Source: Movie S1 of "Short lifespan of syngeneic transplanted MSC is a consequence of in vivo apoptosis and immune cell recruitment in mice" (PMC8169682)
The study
The authors transplant mesenchymal stromal cells (MSC), grown from the bone marrow of male non-obese diabetic (NOD) mice, into NOD females by several routes and follow the location and fate of the cells by optical imaging. In culture, they test how low oxygen and inflammatory cytokines affect the same kind of cells.

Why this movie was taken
It is the culture test of low oxygen alone (2% O2, no cytokines added); a companion movie shows hypoxia plus TNFα and IFNγ. Single panel: phase contrast in grey, with green fluorescence from CellEvent Caspase-3/7 reagent, which lights up where caspase 3/7, enzymes of apoptosis, are active. According to the methods, the reagent was added after 24 h of treatment and cells were then imaged every 20 min for the next 24 h with a PAULA cell imager. The file has 61 frames, which would be about 20 h at that interval, so the exact span is unsure. No clock or scale bar is visible in the frames supplied.

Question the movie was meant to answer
Does low oxygen by itself affect caspase 3/7 activity and the state of MSC in culture over this period?

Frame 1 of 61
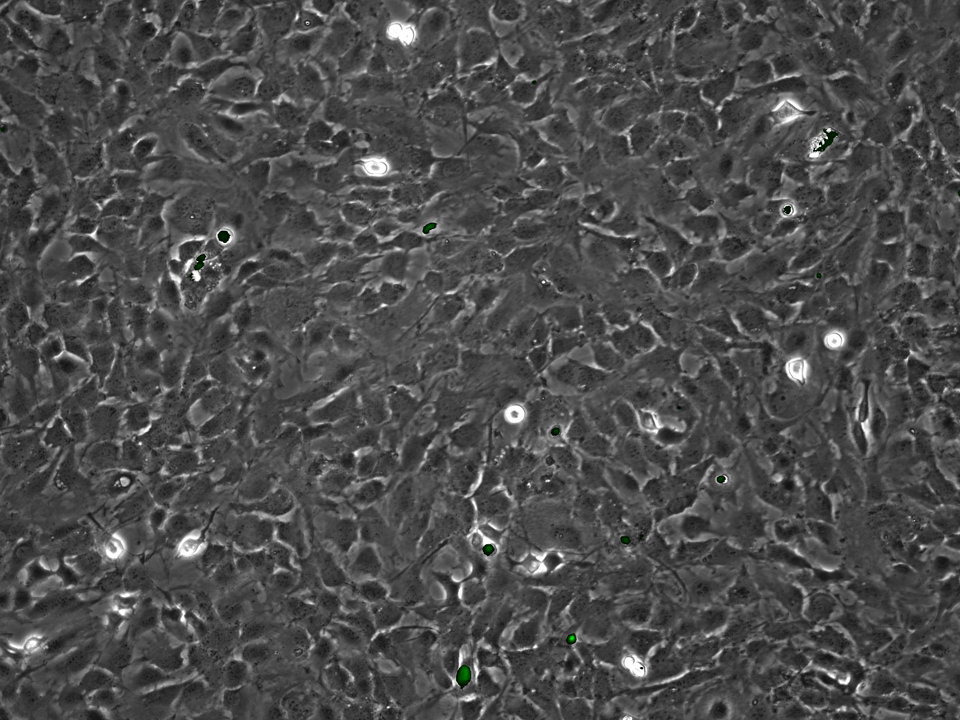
Mesenchymal stromal cells from NOD bone marrow form a nearly confluent sheet here, in which flat, broadly spread polygonal cells and some elongated ones touch their neighbours. Spreading depends on integrin adhesions and a tensioned actin cytoskeleton, so this shape indicates that most cells are still well attached after roughly 24 h at 2% O2. In other work, cells at such oxygen levels stabilise HIF-1α and shift toward glycolysis; marrow stromal cells come from a low-oxygen tissue and often tolerate this while glucose lasts.

The experiment asks whether hypoxia alone pushes them into apoptosis. Active caspase 3/7 cuts the DEVD peptide from the CellEvent reagent, freeing a dye that binds DNA, so signal marks cells in which the executioner step has been taken. Only about a dozen objects are positive among several hundred cells. Most are small and compact, consistent with shrunken apoptotic cells or condensed nuclei, and some are probably remnants of earlier deaths.

A similar number of rounded, refractile cells lack signal; they could be in mitosis, loosely attached, or dying before or without caspase activation. Apoptosis is therefore sparse and scattered at the start, and without a normoxic culture in view, this low level cannot be attributed to hypoxia.

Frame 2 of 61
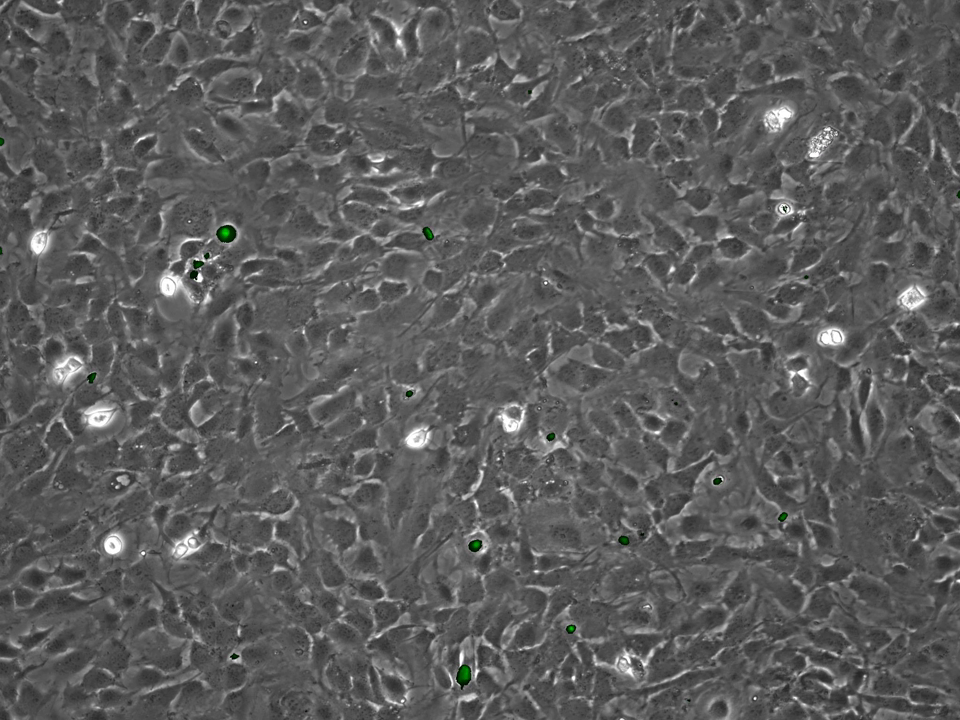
The stromal cells are still dividing at 2% O2, which makes mitosis the best explanation for many of the rounded, unlabelled cells in the first note. Over this one interval, nominally 20 min, a round cell on the right takes on a two-lobed shape that fits cytokinesis. The refractile pair near the top is replaced by two flatter cells, probably daughters re-spreading, while several previously flat sites on the left now hold rounded cells. Mitotic cells loosen their adhesions and stiffen their cortex, then re-attach, so such quick turnover is expected; some rounded cells could still be dying.

Apoptosis continues in single cells. The round cell beside a fragmented neighbour on the left has a larger, brighter CellEvent signal, consistent with ongoing substrate cleavage and dye accumulation. A few small positive bodies appear. At upper right, however, a granular refractile cell that was weakly labelled in the first frame loses its signal, and a small round body below it keeps only a trace, so some objects are near the detection limit. The surrounding sheet remains spread, with no clear wave of caspase activation.

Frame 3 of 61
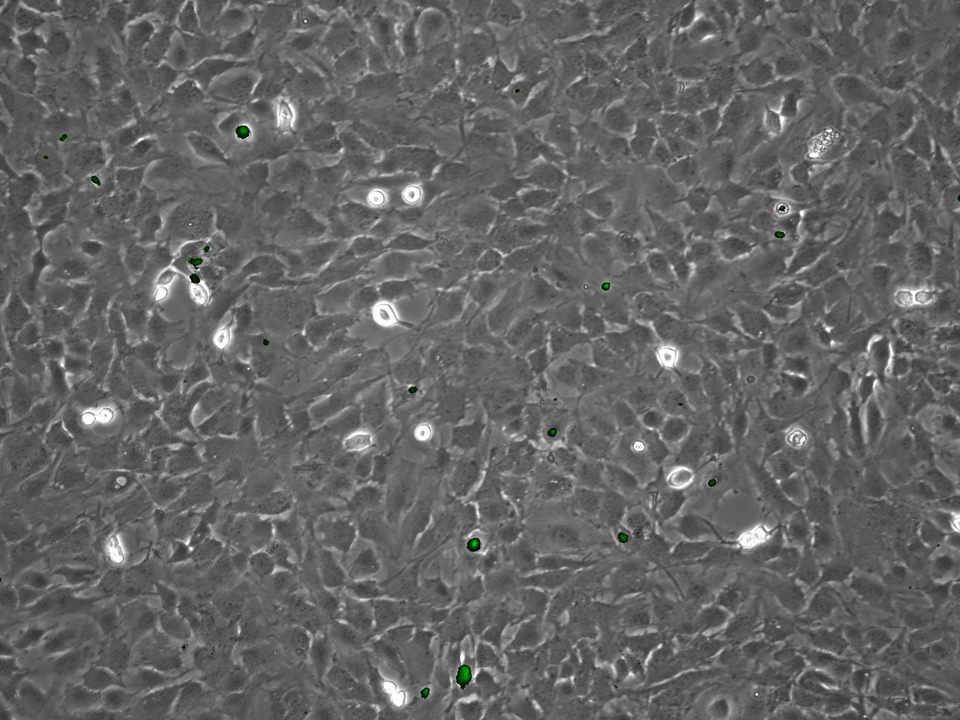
The sheet keeps cycling cells through mitosis while caspase 3/7 activity stays sparse. The two-lobed cell on the right has gone, flattened cells now occupy its place, and the angular refractile cell near the right edge has become a touching pair. On the left another rounded cell is now a doublet, fitting cytokinesis. Beside the fragmented apoptotic cell, the single round cell is replaced by two partly spread cells joined by a thin strand, probably daughters still separating. New rounded cells appear elsewhere, so the supply of likely dividing cells persists at 2% O2. One of them, at mid-right, is granular from the start and sits over a sheet that stays spread, so it may be a loose or dying cell that settled there. The granular refractile cell at upper right keeps its form without its first-frame label, so it is probably dying or already dead.

CellEvent-positive objects number about the same: several stay put, while others vanish or appear, as loose remnants would. The bright round cell has probably detached and drifted upward, appearing smaller and dimmer, so its earlier brightening may partly reflect focus rather than further cleavage.

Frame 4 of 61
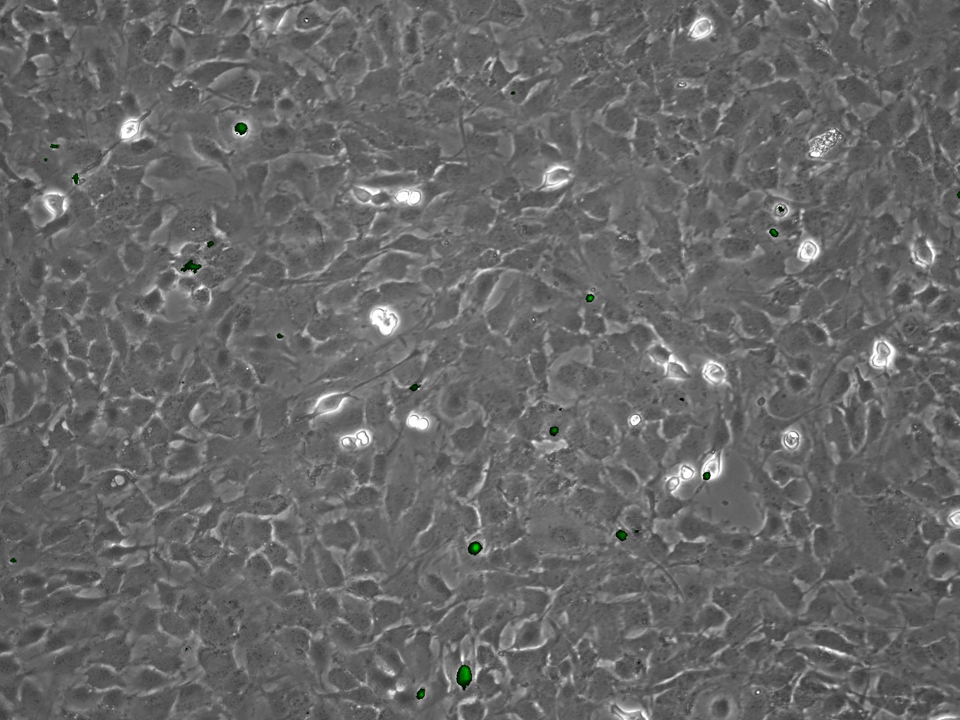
The stromal cells are completing division in quick succession, so 2% O2 has not arrested their cycle. Near the top left of centre, two neighbouring rounded cells have both moved on: one now looks like two flattening daughters, the other is a tight doublet. At least three more rounded or retracted cells have become doublets, and the large round cell below them is lobed, as in cytokinesis. Earlier doublets and several refractile cells have flattened back into the sheet, while new ones round up with thin retraction fibres still anchored. Rounded cells that have not progressed, including the granular one at upper right, are more likely delayed or dying.

Active caspase does not spread: the count of CellEvent-positive objects is about the same, and the bright round cell holds its place and signal. Small bodies mostly shift or change shape, and one sits against a newly rounded neighbour, probably as a remnant moved by that cell. Beside the fragmented cell, one presumed daughter has flattened while its partner remains small and granular, so its fate is uncertain.

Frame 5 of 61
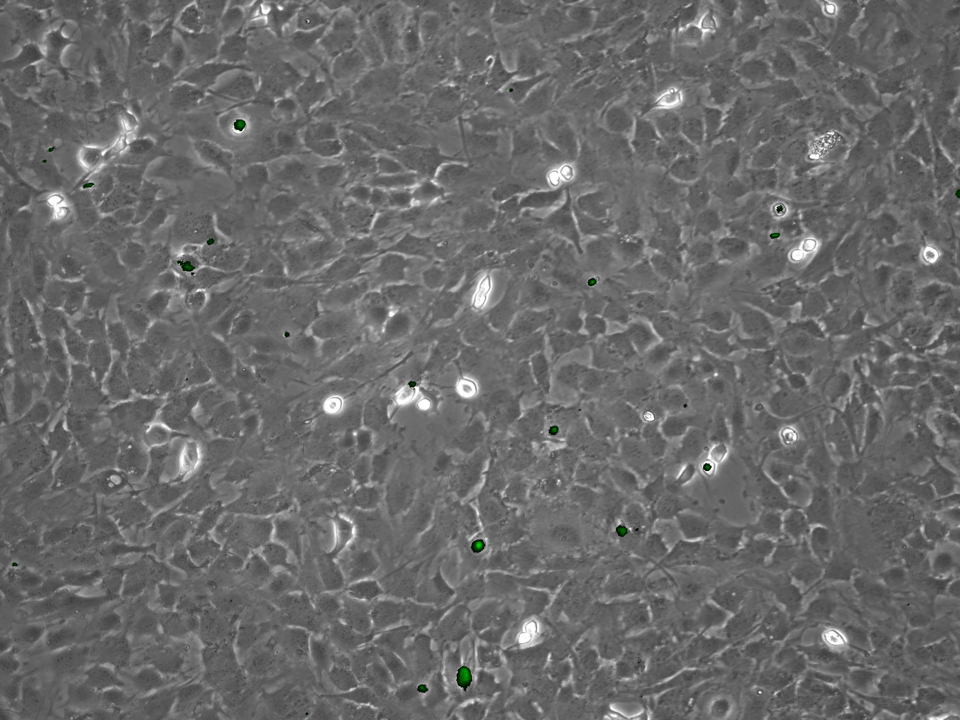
The stromal cells keep finishing mitosis at 2% O2, and their daughters re-attach fast. The large lobed cell left of centre has become two flat cells meeting at a bright junction, and the tight doublets above and below-left of it have also flattened into the sheet, so adhesion and spreading recover within about one interval. Two more rounded cells, one above centre and one at upper right, are now doublets, which supports mitosis over death for them. Others are rounding up, including one near the centre still anchored by retraction fibres. A nearby pair is re-spreading unevenly: one member has elongated while the other remains round.

Active caspase 3/7 stays confined to scattered compact bodies, similar in number and mostly in place. One small round body at upper right still carries the weak CellEvent signal it had in the first frame, close to the detection limit. The granular cell and the round cell at mid-right still have not progressed, so they are probably arrested or dying.

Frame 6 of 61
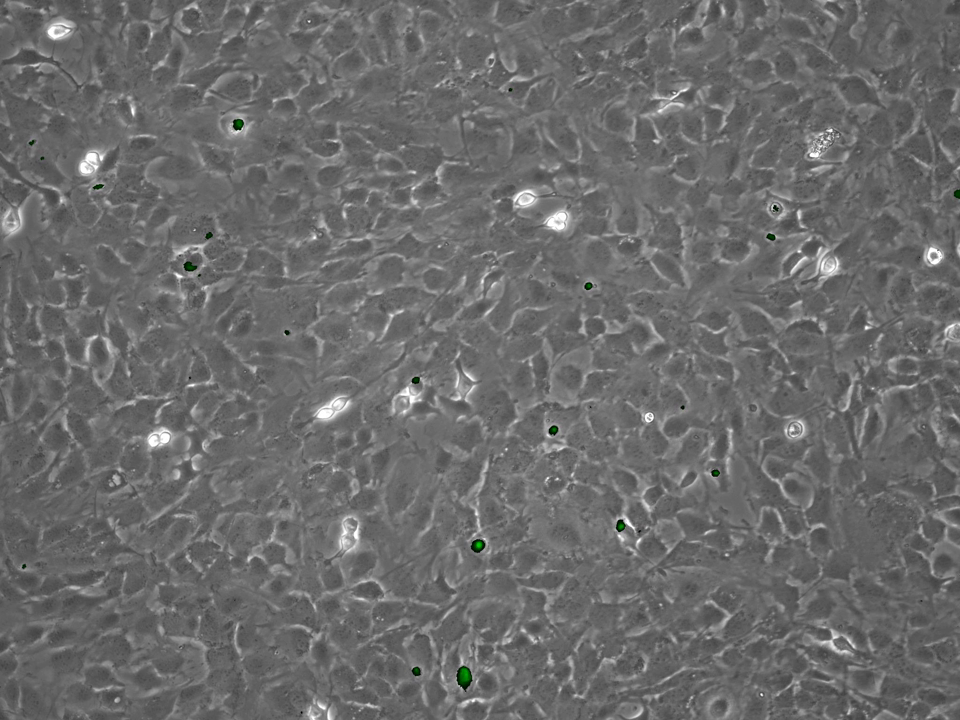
Mitotic turnover at 2% O2 continues. The round cell left of centre has become an elongated doublet, as in cytokinesis, while its neighbour near the centre now has a flattened, pointed shape and is re-attaching. The lower-centre doublet has also rejoined the sheet, and the upper-right one is spreading unevenly. New doublets at left, probably from cells already retracting there, show that more cells are entering division. In many mammalian cells rounding lasts about 30–60 min, so this near-complete replacement suggests that the frames may be more than 20 min apart.

Apoptosis has not visibly increased. Near the right-hand gap, a compact CellEvent-positive body persists while the refractile cells beside it flatten, so it is probably a remnant rather than their nucleus. The small body at upper right keeps its weak signal, supporting real caspase activity. The unprogressed cell at mid-right is rounder, less refractile and still unlabelled, perhaps losing membrane integrity, though focus could contribute.

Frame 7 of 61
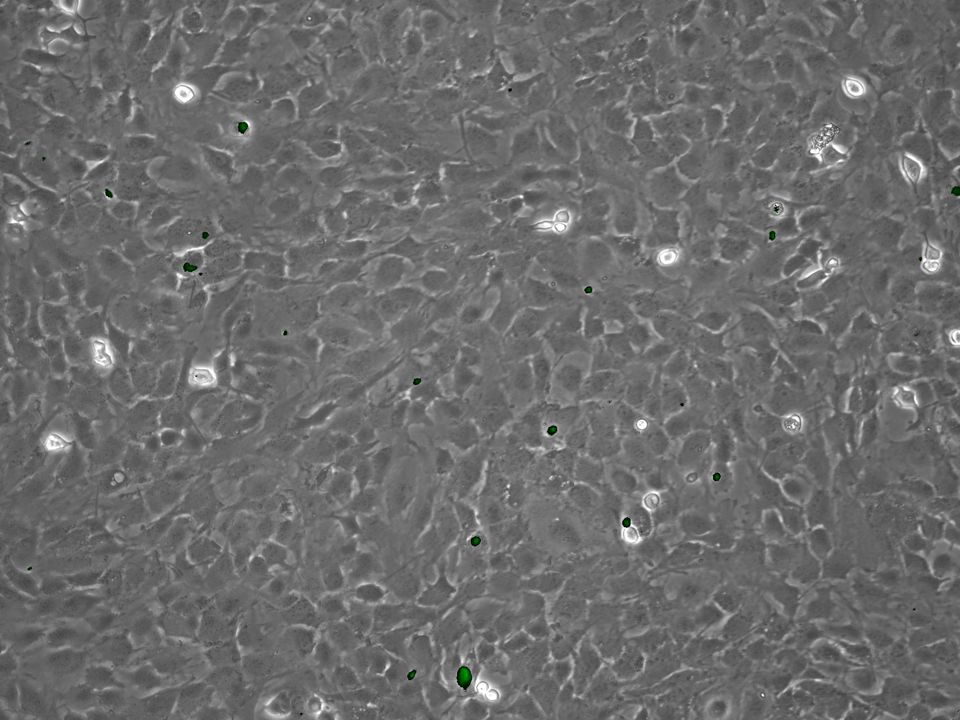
Division keeps turning over at 2% O2, as one set of cells leaves mitosis and another enters. The four doublets on the left and below centre have dropped back into the sheet; the one at mid-left is now two small, adjacent low-contrast cells, as expected of daughters re-spreading. The lobed cell above centre and the round cell near the right edge have become doublets, while previously flat sites now hold rounded or retracting cells, so entry into mitosis is not visibly falling.

CellEvent-positive bodies stay similar in number and place. One left of centre persists after the refractile pair beneath it flattened, and another remains beside, not inside, a newly rounded cell. Both therefore look like remnants lying on living neighbours rather than new caspase activation. The stalled mid-right cell is still granular and has not gained signal, which fits degeneration without detectable caspase 3/7, though its cause is unclear.

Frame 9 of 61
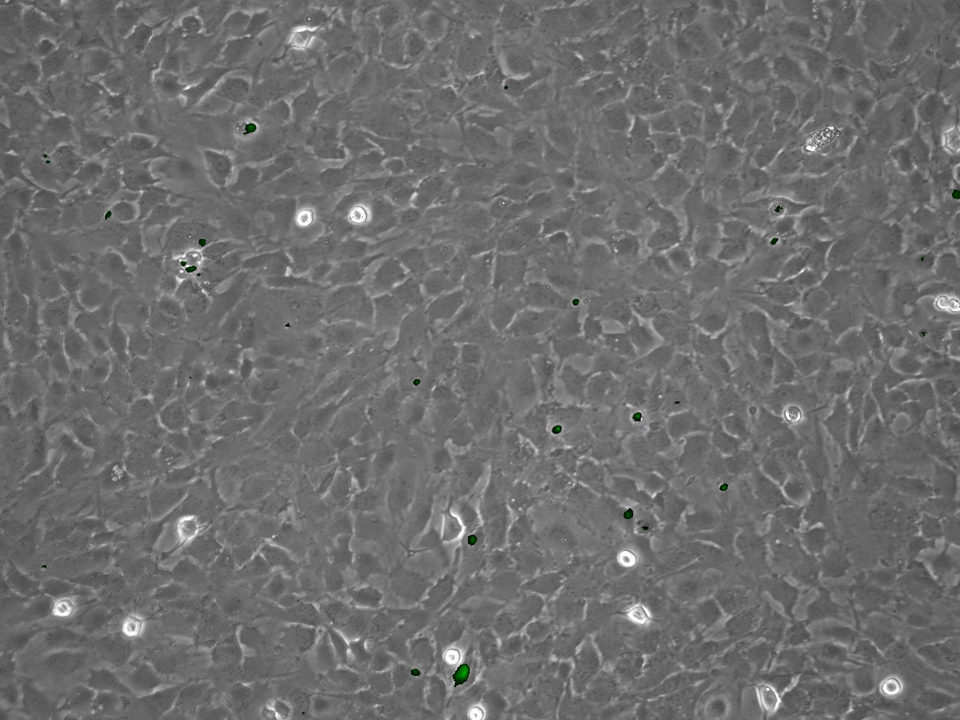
Apoptosis gains one convincing new case while the sheet keeps dividing. A small, round refractile body right of centre, unlabelled before, acquires CellEvent signal almost in place and keeps it, which fits a shrunken cell whose caspase 3/7 became active after it had rounded; a remnant settling there is less likely. At left, the apoptotic site now holds several positive pieces among refractile blebs, probably through breakup into apoptotic bodies. The positive object at upper left has gained a granular fringe, also suggesting disintegration. Such fragmentation means that counting positive objects would overstate the number of dying cells.

Three rounded cells, two near the top and one at mid-left, passed through doublets and flattened back into the sheet, while a fresh set has rounded up elsewhere. Division therefore still completes at 2% O2. Below centre, a round unlabelled cell has moved away from the positive body beside it, supporting the remnant reading. The stalled upper-right and mid-right cells remain unlabelled.

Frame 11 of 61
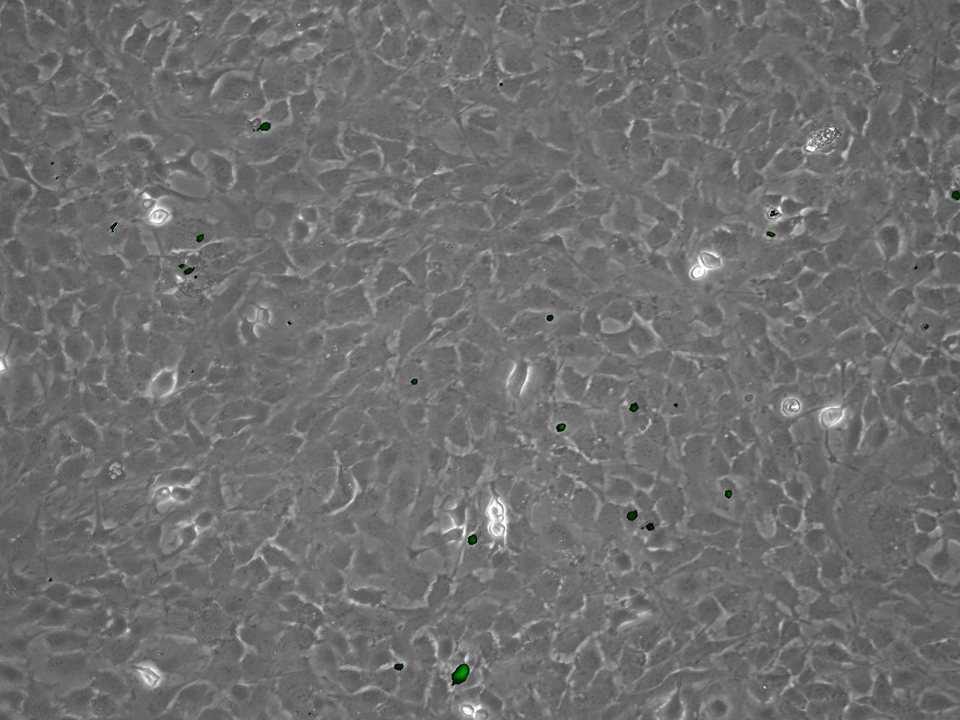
The stromal cells carry another group through division at 2% O2, with re-spreading now outpacing new rounding. The two rounded cells at upper left flatten one after the other. Left of centre, a cell that was spread at the start rounds and already shows two flattening lobes by the end, so adhesion is released and rebuilt within two intervals. Round cells below it also give way to low, partly spread pairs, and one right of centre ends as a doublet. Fewer single rounded cells remain, but entry into mitosis fluctuates too much to infer arrest. The stalled mid-right cell, round since frame 3, still neither divides nor gains CellEvent signal; delayed mitosis or caspase-negative decline could explain it.

Apoptosis remains scattered. The recently activated body right of centre keeps its signal but looks less refractile, fitting a late apoptotic cell. At left, the refractile bleb disappears while positive pieces remain, probably through further breakdown or detachment. A weak fragment below right of centre becomes more clearly positive, but focus could contribute.

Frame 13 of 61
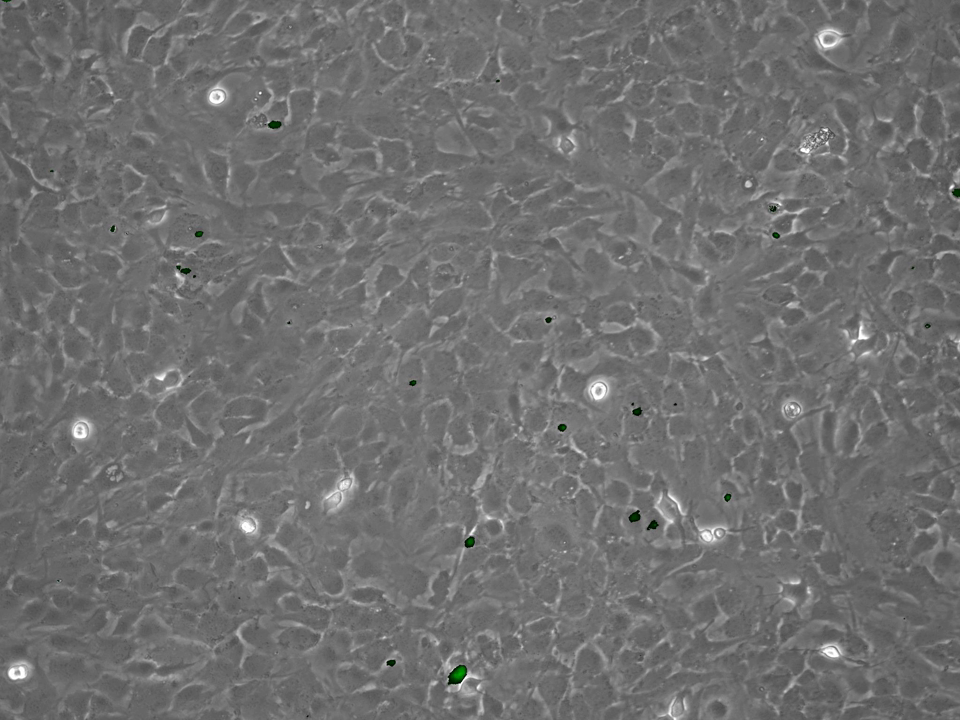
At 2% O2 the stromal cells are still entering and completing division, so the drop in rounded cells at frame 11 was a fluctuation, not arrest. A cell left of centre goes from spread to round to doublet over two intervals, as in mitosis followed by cytokinesis. The elongated cell near the centre becomes two-lobed and then merges back into the sheet, and the older doublets above right of centre and below centre also flatten. At upper left, a flat cell first retracts, then rounds fully, with adhesions released before mitosis. Another fresh pair below right of centre is small and uneven, so unequal re-spreading or early death remains possible.

Caspase 3/7 activity shows no clear new onset. A tiny fragment beside one CellEvent-positive body right of centre fits continuing breakdown of an already dead cell. The mid-right round cell still neither divides nor gains signal, making normal mitosis less likely and prolonged arrest or caspase-negative decline more so.

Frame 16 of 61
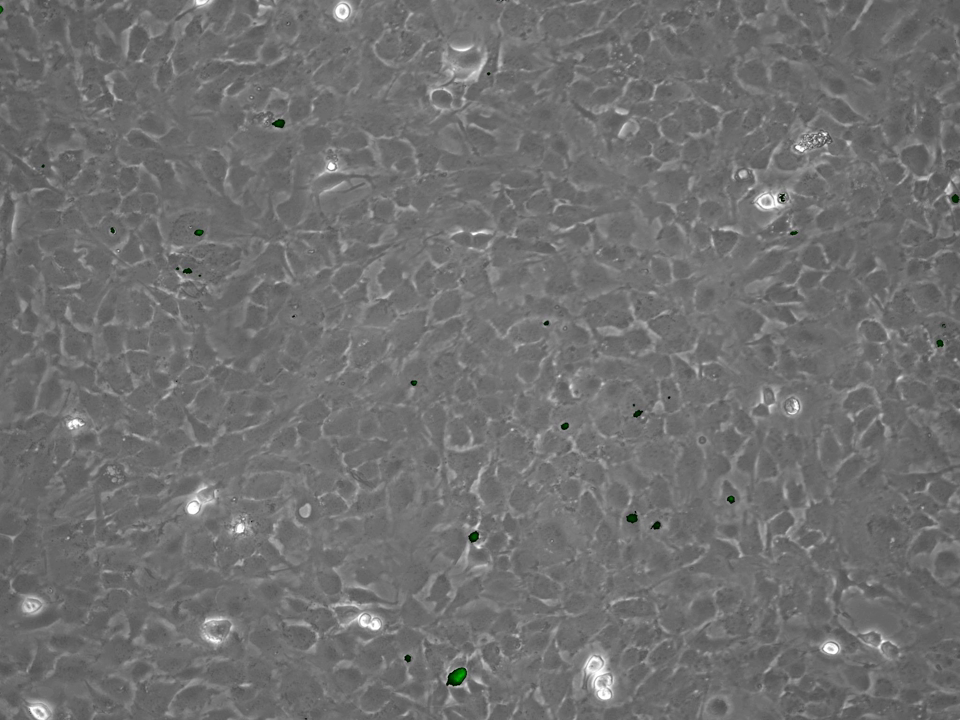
The sheet keeps dividing at 2% O2, and it also opens and begins to repopulate a small gap. At lower right, a smooth hollow appears between stretched cell edges, probably because neighbours pull away as they retract. Two cells on its rim then round up, one becomes two-lobed, and small daughters settle along the edge. The uneven pair noted at frame 13 has flattened into the sheet, making early death less likely. Near the stalled mid-right cell, a neighbour rounds and becomes a re-spreading pair while the stalled one stays round, so conditions there still permit division and the block is probably the stalled cell's own.

Some cells appear to degenerate without clear caspase signal: a round cell left of centre breaks into granular blebs, and one product of the mid-left division turns refractile and ragged. They could be dying before, or independently of, caspase 3/7 activation. CellEvent-positive bodies remain scattered; those at upper right shift as a neighbour rounds, again like remnants, and a clearer one near the right edge may have drifted.

